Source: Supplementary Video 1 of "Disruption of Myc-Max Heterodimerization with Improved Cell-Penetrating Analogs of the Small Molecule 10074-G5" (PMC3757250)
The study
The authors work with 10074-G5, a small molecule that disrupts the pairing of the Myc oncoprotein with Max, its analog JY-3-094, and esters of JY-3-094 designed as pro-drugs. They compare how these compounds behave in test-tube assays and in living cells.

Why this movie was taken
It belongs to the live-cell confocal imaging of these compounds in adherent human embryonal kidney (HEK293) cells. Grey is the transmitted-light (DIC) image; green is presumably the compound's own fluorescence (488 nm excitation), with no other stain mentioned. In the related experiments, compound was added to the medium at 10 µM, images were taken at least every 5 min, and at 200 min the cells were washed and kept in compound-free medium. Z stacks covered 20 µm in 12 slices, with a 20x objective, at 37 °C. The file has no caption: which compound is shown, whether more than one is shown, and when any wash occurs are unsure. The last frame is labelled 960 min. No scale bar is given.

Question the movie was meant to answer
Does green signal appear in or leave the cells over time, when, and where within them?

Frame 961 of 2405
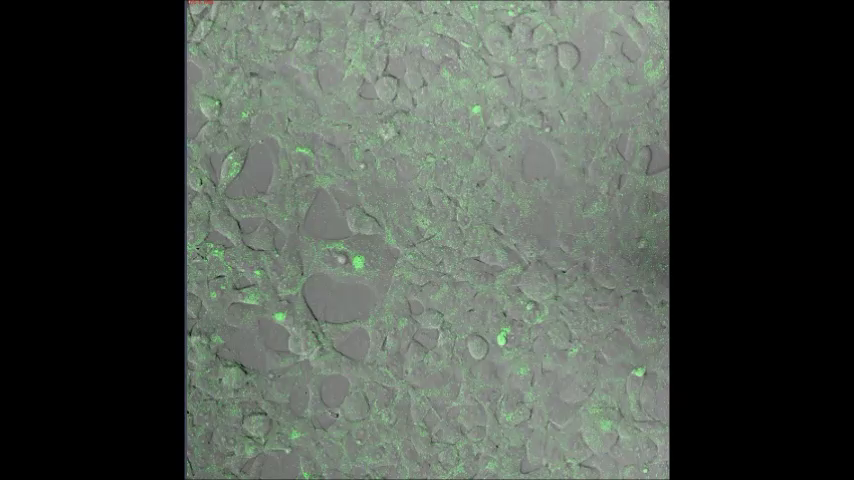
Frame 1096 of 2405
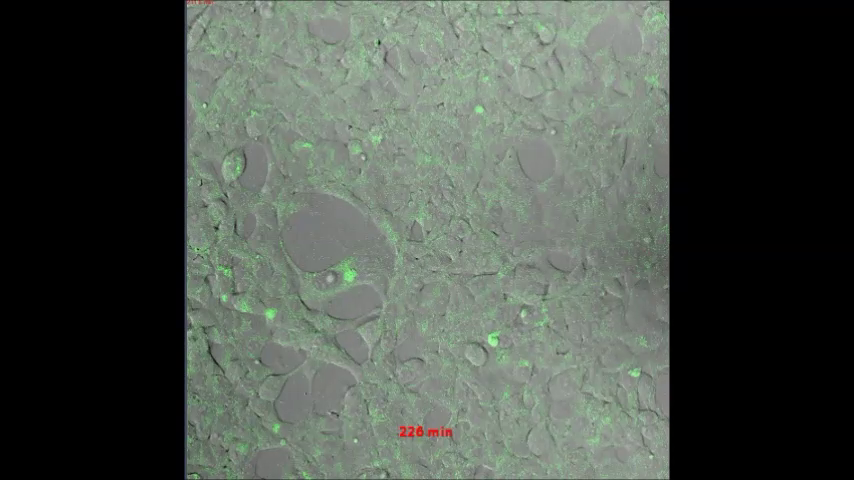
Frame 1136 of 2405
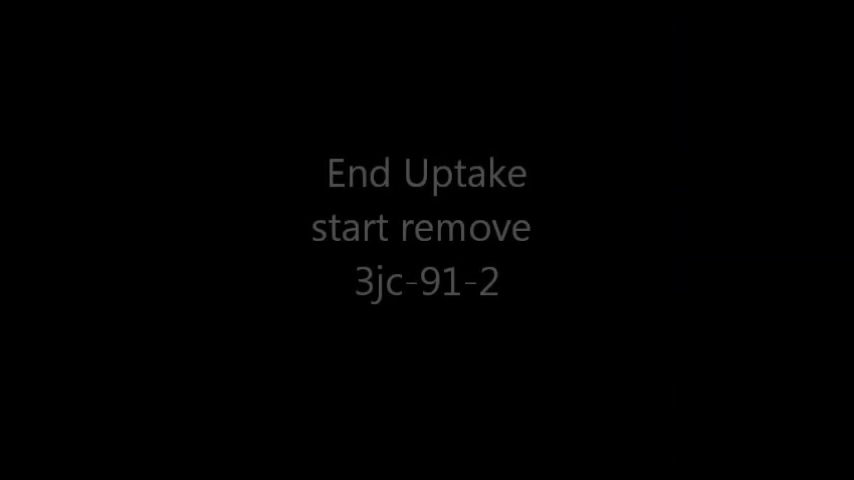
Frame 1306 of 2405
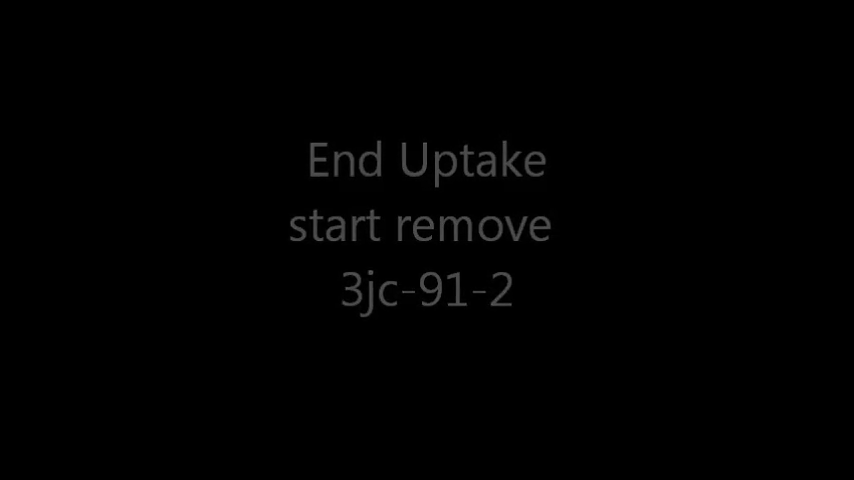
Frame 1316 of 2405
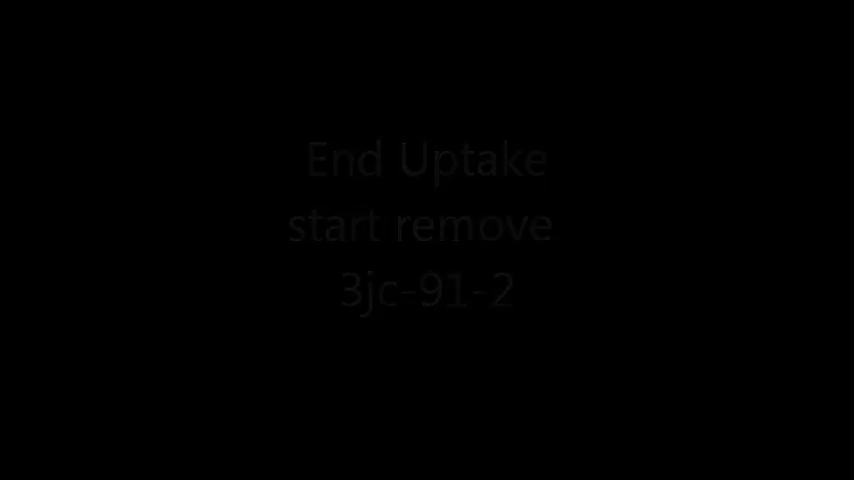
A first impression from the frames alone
One rounded body fills with signal gradually and stays bright for hours while its touching neighbour stays dim. Frames show two small bodies, both dim at frame 691. One becomes strongly fluorescent by about frames 811 to 961 and stays bright after the living sheet clears. It looks coarsely speckled at first and more compact late on. The neighbour stays dim throughout, even when the two touch (about frames 1651 to 1771). The delayed start differs from the immediate labelling of the sheet. Established knowledge: dying cells lose membrane integrity and expose proteins and lipids. Inference: the body passes a death or permeability step that exposes tight binding sites, or it develops autofluorescence like the speckled pre-dose cells. A third option is that it was engulfed and its contents trap compound in an acidic compartment.

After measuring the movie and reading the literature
One clinging cell body lights up late
In one event, a small rounded body on a flat cell stayed dim for nearly two hours after a fluorescent drug was added, then swelled, lost its raised outline and lit up over about 25 minutes, and stayed lit to the end of the movie, while a similar body beside it had been green at first and had already faded.

The cause could not be tested: there is no death, acid or membrane marker, no z-sections, no second movie and no undosed dish. What follows is one event.

A HEK293 sheet was given 3JC-91-2, a fluorescent ester of the Myc inhibitor JY-3-094. A flat cell carries two rounded bodies. Body A is close to its surroundings for nearly two hours, apart from a small unresolved bump at 41-51 min. It then rises from about 20 to 60 display units in 20 min (midpoint 122 min, 10-90% 24 min) and settles near 80, while the sheet and the neighbour's outline stay steady. After the wash A stays lit to the last true frame.

The first reader's contrast needs correcting. The neighbour was clearly green in the first post-dose image and faded within about 40 min. That fading overlaps a dip of the whole field, perhaps focus, but two other bodies recovered and the neighbour did not.

A search found 23 lasting compact signals, nine starting after 100 min. Of eight viewed, only A is an isolated dim body turning bright; the others are already-green bodies or patches in spread cells. Retention is less special: six long tracks survive the wash, including bodies lit by 46 min, although only A runs unbroken to the end.

Before lighting, A is lobed and larger than its neighbour, its relief falls, then its halo vanishes and it shrinks. Later its host rounds up with A inside the outline and seems to divide. I favour engulfment of a dying body (45%), closely followed by a rupture step exposing binding sites (35%); focus movement is not excluded. Corpse acidification elsewhere has similar timing. But an acid-specific explanation is weak: this ester yields only about 1 µM JY-3-094 in the two lines assayed, and the uncut ester already glows in PBS. Pre-dose cells reading 10-31 leave room for autofluorescence late on, and display contrast differs between phases, so the retained fraction is only approximate.

The paper's Fig. 3 inset pictures this same pair as a typical image; text, curves and supplements treat averages and speckled versus diffuse signal. The nearest known work is the corpse-acidification study PMC7612538. What remains new is small: one drug-lit body with similar timing. Also, the '960 min' frame is the pre-dose image reused.

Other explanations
1) Membrane rupture or another death step exposing binding sites, without engulfment: about 35%. For: swelling and loss of relief fit rupture (established knowledge); an NBD dye brightens on binding protein. Against: the ester is in the sheet and in B within 1 min, so entry should not be the limit; A then shrinks.
2) The body moving into the focal plane: about 13%. For: relief and green change together, and focus is a live issue here. The whole field dips at 11-31 min in the movie and in Fig. 3, whereas Fig. S7B (fresh cells given spent 3JC-91-2 medium) shows no such dip. B's early fading overlaps this dip but, unlike two other bodies, B did not recover. Against: field and neighbour are steady at the step and the light lasts hours. Whether frames are slices or projections is not stated.
3) Acquired autofluorescence: about 5% for the rise, perhaps 25% for the late residue. Pre-dose granular cells read 10-31, near A's late 34-45, with uncertain scaling. Against for the rise: peak about 80, and much is lost at the wash with the compound.
4) Splice or display artefact: about 2%. Re-contrast and a reused frame exist, but not at the step.

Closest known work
Nearest: PMC7612538 (opened, passages): engulfed corpses brighten a genetic pH sensor after a lag, about 25 min to full acidification, with shrinkage. Same order and time scale; differs in sensor, macrophages and proof of engulfment. New here is only that a fluorescent Myc-inhibitor ester marks a body with similar timing in HEK293, once, with engulfment unproven.
PMC3757250 (opened): source; pictures the pair only.
PMC3485219 (opened): apoptotic-model phagosomes acidify more slowly than IgG-opsonised ones in a non-professional phagocyte.
PMC2699028 (opened, passages): epithelial cells, beads; internalisation 23-32 min, acidification 3-4 min.
PMC7822940 (opened, passages): vacuole pH drops sharply with inner-cell death in cell-in-cell structures.
PMC7058046 (opened, passages): NBD dye brightens on albumin.
No direct match for a fluorescent drug or ester in dying or engulfed bodies in three searches (titles and openings only).

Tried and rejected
Whole-field focus or gain step at onset: rejected. Pre-existing autofluorescence: rejected for the rise, open for the residue. A general late switch-on of rounded bodies: not supported, 1 of 8 late tracks viewed. A post-wash late onset (track starting at frame 2091): not clean, green is already there at frame 2011. Frame 2311 as end point: rejected. Automatic tracking of A before 106 min locked onto the host's green patch, and tracking of some other bodies was lost late; A and B during uptake were placed by hand.

